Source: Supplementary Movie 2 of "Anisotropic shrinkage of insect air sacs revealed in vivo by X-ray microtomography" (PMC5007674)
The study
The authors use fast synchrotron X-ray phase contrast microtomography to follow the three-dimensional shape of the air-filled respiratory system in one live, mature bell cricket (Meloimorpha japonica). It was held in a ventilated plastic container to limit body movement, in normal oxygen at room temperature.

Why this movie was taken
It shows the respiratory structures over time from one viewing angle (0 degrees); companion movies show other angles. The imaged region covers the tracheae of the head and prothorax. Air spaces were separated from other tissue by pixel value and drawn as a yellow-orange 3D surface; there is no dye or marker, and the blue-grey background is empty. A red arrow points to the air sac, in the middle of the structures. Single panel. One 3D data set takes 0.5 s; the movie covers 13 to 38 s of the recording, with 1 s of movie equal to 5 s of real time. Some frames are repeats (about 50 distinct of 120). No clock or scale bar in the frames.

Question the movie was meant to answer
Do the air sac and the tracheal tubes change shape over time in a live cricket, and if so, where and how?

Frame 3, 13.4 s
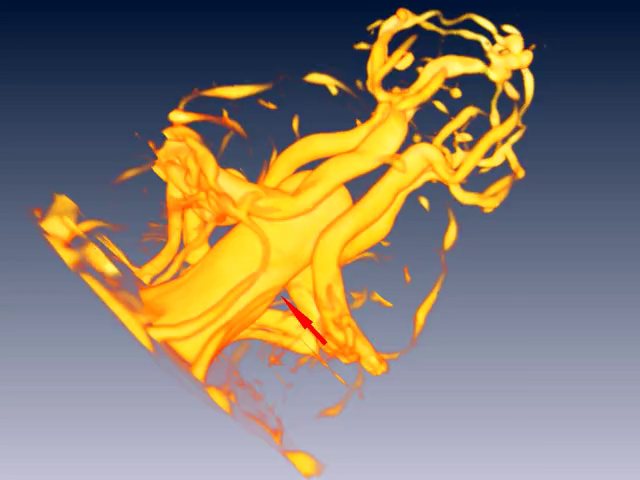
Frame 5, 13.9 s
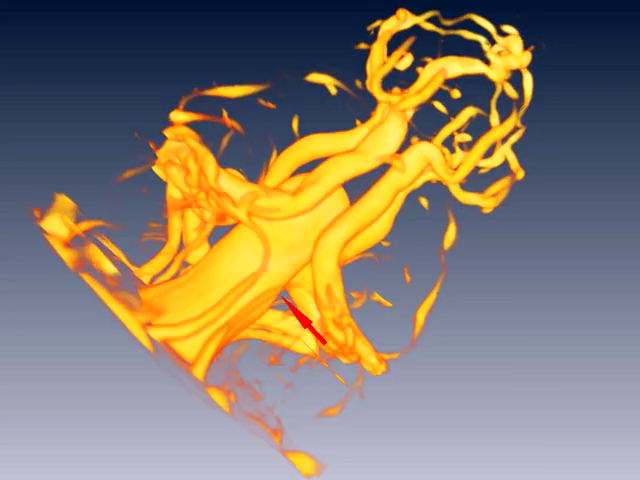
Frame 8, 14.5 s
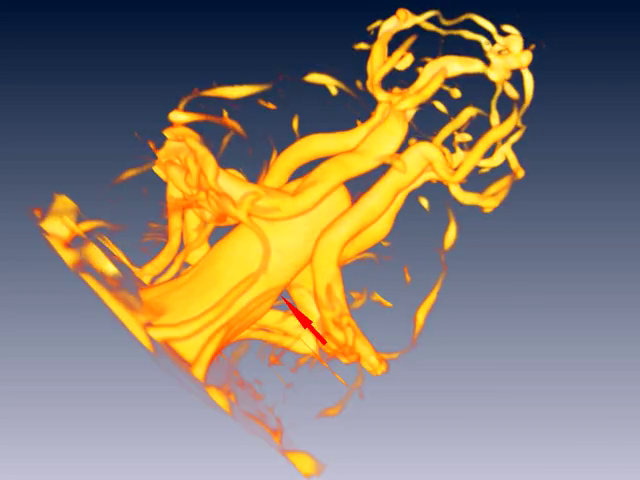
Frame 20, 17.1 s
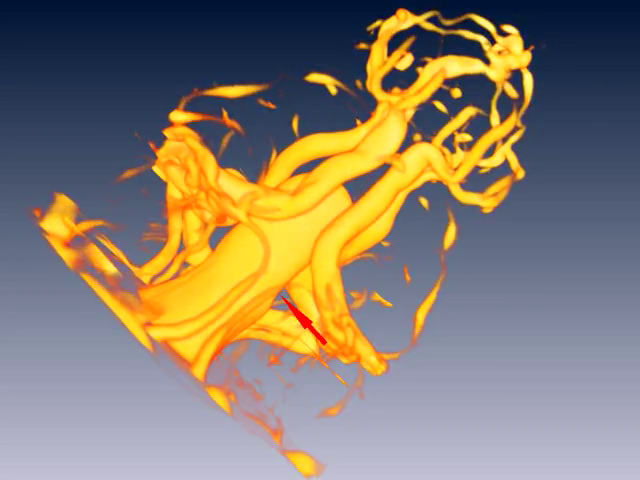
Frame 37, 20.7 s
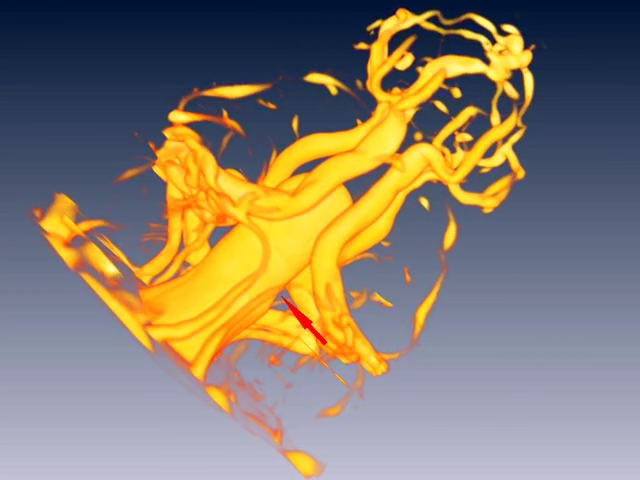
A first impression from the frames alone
Two parts of one air sac keep different rhythms. Seen: the front end draws back in brief strokes at about 13.9, 25.2 and 36.5 s (intervals about 11.3 s). The side wall is innermost at about 18.1, 27.3 and 36.5 s (intervals about 9.2 s) and moves slowly, with rests. The third side squeeze starts with the front end still, and the first front stroke comes without a side squeeze. Inference: one pressure acting evenly on a uniform bellows would not give two intervals and two time courses, so there are probably two local drivers, for example a slow haemolymph pressure cycle and a separate muscle or gut contraction. Each rhythm rests on only two intervals.

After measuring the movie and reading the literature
Cricket air sac pulses in two rhythms
In one living cricket, the rear of a chest air sac swells and shrinks slowly about every 8.6 seconds while its front is briefly squeezed about every 11 to 12 seconds, which the source paper already measured and plotted.

What could not be tested comes first: no pressure or muscle record exists, and there is one animal and one 75 s run. So what drives the motion stays open.

An air sac is a soft part of an insect's air tubes thought to act as a bellows. The first reader saw this cricket's sac move on two schedules. That is correct. Tracking the walls shows 3 of 3 front strokes at 14, 25 and 36 s and 3 of 3 slow side squeezes near 18, 27 and 36 s, while control regions move a few tenths of a pixel at most. Movie 4 shows the same times from another angle.

The reader worried that each rhythm rested on two intervals. The raw slice movies cover 75 s. Slice 110 has eight slow minima, mean interval 8.64 s. Slice 180 has seven strokes, mean interval 11.75 s, with gaps of 10.5 to 14 s. All seven exceed any stroke-free drop at that slice, but only five of seven do at slice 290, nearer the tip.

Do two rhythms mean two drivers? Strokes fall at scattered phases of the slow cycle (R = 0.18, n = 7), and a one-phase lock with jitter up to 1.5 s would rarely look like that (about 1% or less). Against this, a 4:3 ratio lock is not excluded (R = 0.61, p = 0.06, one of four tests). The parts are also coupled: in 5 of 7 strokes the rear expands beyond matched stroke-free stretches, in 1 it does not differ, and in 1, at 14 s, it shrinks more. I hold two inputs on one coupled sac at about 70%. Haemolymph pressure, muscle and gut are untested, and my attempt to see moving tissue failed. Aliased fast pumping is unlikely because walls are sharp in 0.5 s scans.

The source paper already reports the finding. It gives 8.5, 11.8 and 22.5 s for three blocks of slices and plots them in Fig. 3, ties the 11.8 s part to trachea 1, and its supplement describes a sinusoidal lower part and a pulsating upper part with a longer period. I viewed all four figures. Only the phase test and the stroke-by-stroke count of rear expansion are left, and Fig. 3 lets a reader see much of both. The nearest other paper I opened shows pressure differing between body regions of a beetle, not within one sac.

Verdict: real, and in the source paper.

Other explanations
1. One source on a sac of uneven stiffness, including a ratio lock (about 25%). For: parts are coupled in 5 of 7 strokes, and the 4:3 harmonic is suggestive (R = 0.61, p = 0.06). Against: a passive snap at a fixed phase is disfavoured by the phase scatter; the last two stroke gaps lengthen to 14 and 13 s while the slow cycle stays near 9 s.
2. Gut or swallowing contraction behind the strokes: untested; nothing seen identifies or excludes it.
3. Scanner, segmentation or drift artefact (under 3%): strokes and slow cycle appear in the raw grey slices, controls are nearly still, and the zigzag has a different period.
4. Aliased fast pumping (under 5%): resting ventilation in dissected crickets has a median period near 1 s. Motion near 2 Hz could alias to 8.6 s, but it would blur walls within one 0.5 s scan, and they are sharp (inference).
5. Head movement pulling the tip: head shift is a few tenths of a pixel, mostly slow drift, but a 0.15 px dip does coincide with the 36 s stroke. Too small to be the sole cause of a 1-3 px stroke, but a shared cause is not excluded.

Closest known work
PMC5007674 (the source, opened): nearest; same animal, data and two rhythms, reported and plotted. Left over: only the phase test and the stroke-by-stroke rear expansion count.
PMC6465363 (opened in passages): in a beetle, haemolymph pressure is uniform within a segment but can differ between abdomen and thorax, with some abdominal pulses absent in the thorax; pulses 0.09 +/- 0.05 Hz. Same: region-specific slow pulses. Differs: pressure, not shape, and not within one sac.
PMC6863954 (opened in passages): cricket singing and ventilation generators can run independently; resting ventilation near 1 Hz in dissected animals. No air sac imaging.
PMC11418177 (search abstract only): hawkmoth air sac pressure and X-ray video in flight; a different pump.

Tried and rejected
Tissue optical flow at strokes against quiet times, to find a contracting muscle or gut: flow saturated in textureless tissue at quiet times too, so it is no evidence either way; frame differences at strokes and quiet times overlapped. The first resampling of the slice movies duplicated volumes and made false steps; replaced in a check. Movie 6 bands at waist, low and base missed cycles at my threshold; its top band gave 14.5 s, mid 11.6 s and 220-260 px 8.7 s. Box intensities in the main movie were dominated by the 1 s zigzag. My first version said inflation is fastest when a stroke coincides; the matched test replaced it, with 5 of 7 for, 1 neutral, 1 against; and the first version's aside about an extra 11 s interval was wrong.

